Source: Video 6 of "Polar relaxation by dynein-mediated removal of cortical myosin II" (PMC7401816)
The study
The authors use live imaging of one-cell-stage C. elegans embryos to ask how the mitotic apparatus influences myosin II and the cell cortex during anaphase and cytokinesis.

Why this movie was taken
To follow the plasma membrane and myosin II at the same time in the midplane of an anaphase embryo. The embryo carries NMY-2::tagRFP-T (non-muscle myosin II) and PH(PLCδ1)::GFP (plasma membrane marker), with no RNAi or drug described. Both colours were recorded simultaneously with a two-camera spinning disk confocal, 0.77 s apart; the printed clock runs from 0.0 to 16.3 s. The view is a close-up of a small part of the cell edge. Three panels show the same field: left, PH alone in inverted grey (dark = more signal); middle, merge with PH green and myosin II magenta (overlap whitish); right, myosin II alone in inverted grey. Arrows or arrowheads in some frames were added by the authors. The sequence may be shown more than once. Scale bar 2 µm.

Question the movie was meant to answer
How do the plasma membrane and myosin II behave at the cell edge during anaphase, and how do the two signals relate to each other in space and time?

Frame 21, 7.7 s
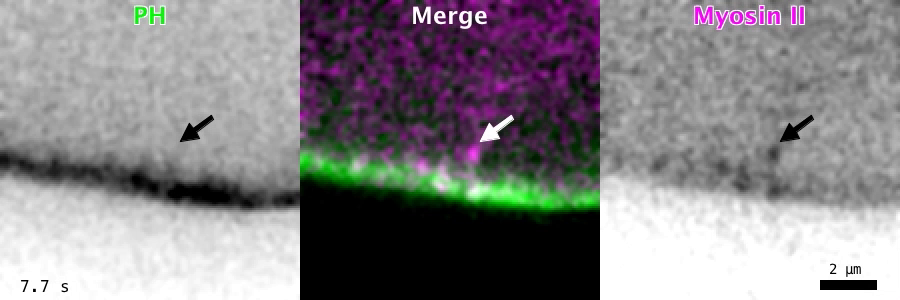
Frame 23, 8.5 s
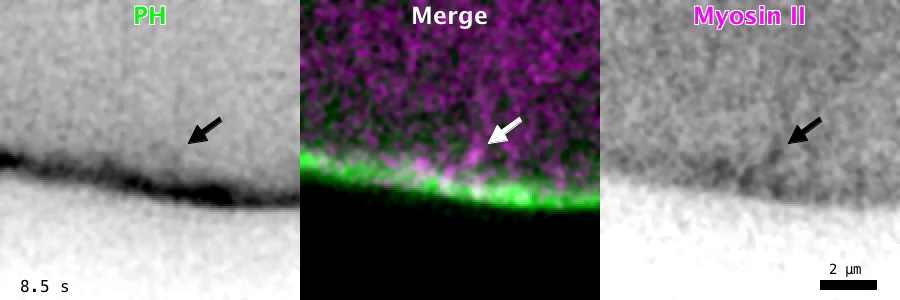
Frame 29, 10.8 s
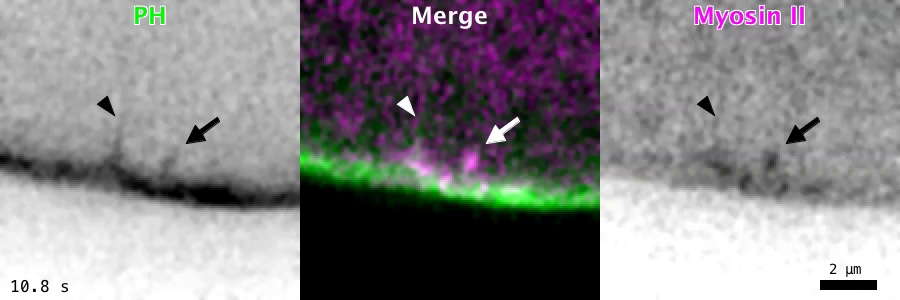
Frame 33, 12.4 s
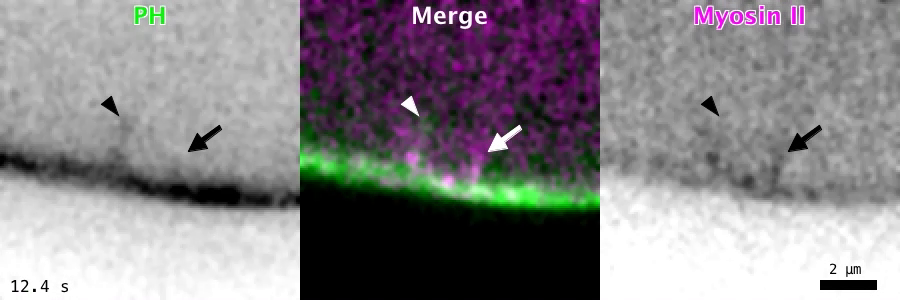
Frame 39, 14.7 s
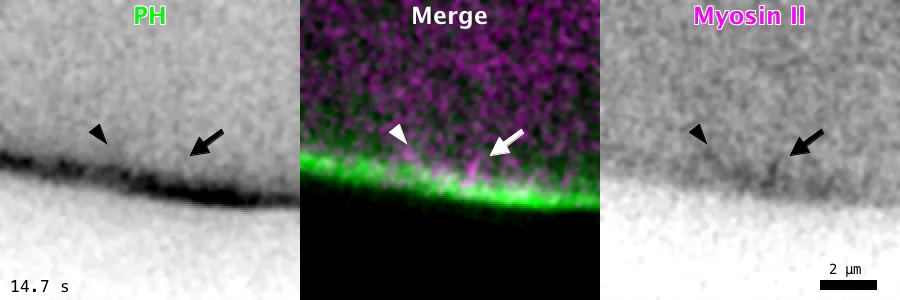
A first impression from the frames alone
Membrane tube extends well beyond the myosin at its base. Seen: PH goes from a bump at 9.3 s to a thin tube about 2 µm deep by 10.8 s, lasting to 12.4 s. NMY-2 gathers at the base, with no clear signal along the outer part. This reverses the arrangement at the first site within the same few micrometres of cortex. Inference: membrane may slip through the cortical mesh where its attachment is weak, so local cortex-membrane adhesion could decide whether a pull removes myosin or only membrane.

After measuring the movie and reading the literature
Membrane tube outruns myosin at cell edge
In one dividing worm embryo, one thin tube of cell membrane was drawn inward with the motor protein myosin detected on its lower part but not at its tip, which the authors had already reported for this same tube.

The tests that would judge the adhesion idea cannot be run: they need actin, a membrane linker, dynein reduction and many events, and this movie offers one tube in one embryo. What can be judged is the arrangement of membrane and myosin on that tube.

During anaphase, fine tubes of membrane are pulled in from the edge of the one-cell worm embryo. The tube here is real. A scan of the whole edge, with no position chosen beforehand, picks it out at 10.1-12.4 s. It begins as a low bump at 9.3 s and reaches at least 2.5 µm from the outer cell edge, about 1.5 µm beyond the blurred cortical band. The scan misses the author-marked short invagination at site 1, so it cannot count short ones.

The myosin part needs narrowing. Myosin is not confined to the base: it exceeds all 23 comparison positions up to about 2.0 µm from the outer edge (z 3.8 and 3.1). Over the last 0.4 µm it is not detected (z 1.0 and 0.0) while membrane is strong (z 9.5 and 6.2). At the same depths the neighbouring site shows the reverse, myosin z 5.0 and 3.7 with little membrane. So the contrast holds for 1 tube against 1 neighbour, but with limited sensitivity: myosin below roughly half to two thirds of the neighbour's level would be missed.

Several readings go against a clean contrast. Tip myosin is z 1.7 in the last two tube time points, and z 1.7 just beside the tube. Myosin appears at this spot before the tube (7.8 s, z 2.9) and after it (15.5 s, z 3.3), which keeps open the possibility that the two arrangements are stages of one event. Myosin at the base was also mostly present before the tube extended. A 1 px vertical difference between the colours is too small to explain the pattern; sideways alignment was not measured.

Cause is untested. Weak attachment, separate pulls on membrane and myosin, and staged events all remain possible. The tube rising from a myosin-rich patch argues mildly against a simple hole in the cortex.

The finding belongs to the source paper. Its text, Fig. 3 A and review history say that some invaginations lack a myosin peak at the tip, and point to this tube. Redemann et al. earlier found myosin foci on some but not all invaginations in perturbed embryos. Video 7 has no second tube that I could see, and my scan of it was not validated. What is left is one detail: myosin climbs part-way up this one tube.

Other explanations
These are not mutually exclusive.
(a) Local weak cortex-membrane attachment decides the class (first reader), about 15%. Tests needed: actin and a linker imaged together, linker weakening, many events, partial dynein depletion. None can be run on these movies. For: partial nmy-2(RNAi) raised invaginations from 3.4 to 42 per posterior pole, though that is cortex weakening, not adhesion. Against: the tube rises from a myosin-rich patch; myosin does not report adhesion either way.
(b) Separate action on membrane and on myosin (authors), about 45%. For: 20 myosin-only, 31 PH-only, 8 double. Against: that count does not separate tubes from free particles, and this tube carries both signals.
(c) Early and late stages of one event, about 25%. For: NMY-2 at this spot at 7.8 s and again at 15.5-16.3 s; some PH at site 1. Against: during the tube the tip has PH without detected NMY-2 in 3 of 3 time points, and site 1 has the reverse at 6.2-8.5 s.
(d) NMY-2 along the whole tube but too dim, about 30%. Pooled control scatter at this depth is about 7 units, so NMY-2 below roughly half to two thirds of site 1's depth-matched +37 and +25 would be missed (my estimate).
(e) Camera misalignment, below 10%. The two outer edges differ by a median of 1 px (0.035 µm) vertically; shifts of up to 8 px sideways raise tip NMY-2 only to z 1.7. Sideways alignment was not independently measured.
(f) Tip leaving the plane or arrow overlay, below 10%. Both colours were recorded simultaneously and arrows were masked. Methods give 0.5 µm z-steps, and I could not tell whether the video is one plane or a projection.

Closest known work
Nearest: PMC7401816, the source (passages opened). Same tube, same statement about its tip. Left as new: only that myosin runs part-way up this one tube.
PMC2924899, Redemann 2010 (passages opened). Same type of invagination, in untreated and weakened embryos; NMY-2 foci on some but not all, in pfn-1 or mlc-4(RNAi). Differs: in the passages read it does not say where along a tube NMY-2 lies in normal embryos; its supplementary figures were not seen.
Tse et al. 2011: not found, not opened; known only as described in checks (anillin-marked invaginations, infrequent and brief in controls).
PMC4592969, ezrin and membrane tension in MDCK cells: search abstract only, a lead for the adhesion idea and not a test.

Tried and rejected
Fixed-column windows without ridge tracing gave unstable positions near the sloping cortex; replaced. The first site-1 comparison used a shallower depth (1.75-2.18 µm) than the site-2 tip (2.04-2.46 µm) and overstated sensitivity; redone depth-matched. I had called a late NMY-2 reading at 15.5 s noise; it beats all controls at 15.5 and 16.3 s, so it is now reported as evidence against a clean contrast. Some single-time values are missing where arrows were masked. The Video 7 edge scan was rejected as unvalidated. Searches for linker or adhesion control of zygote invaginations found no direct test.

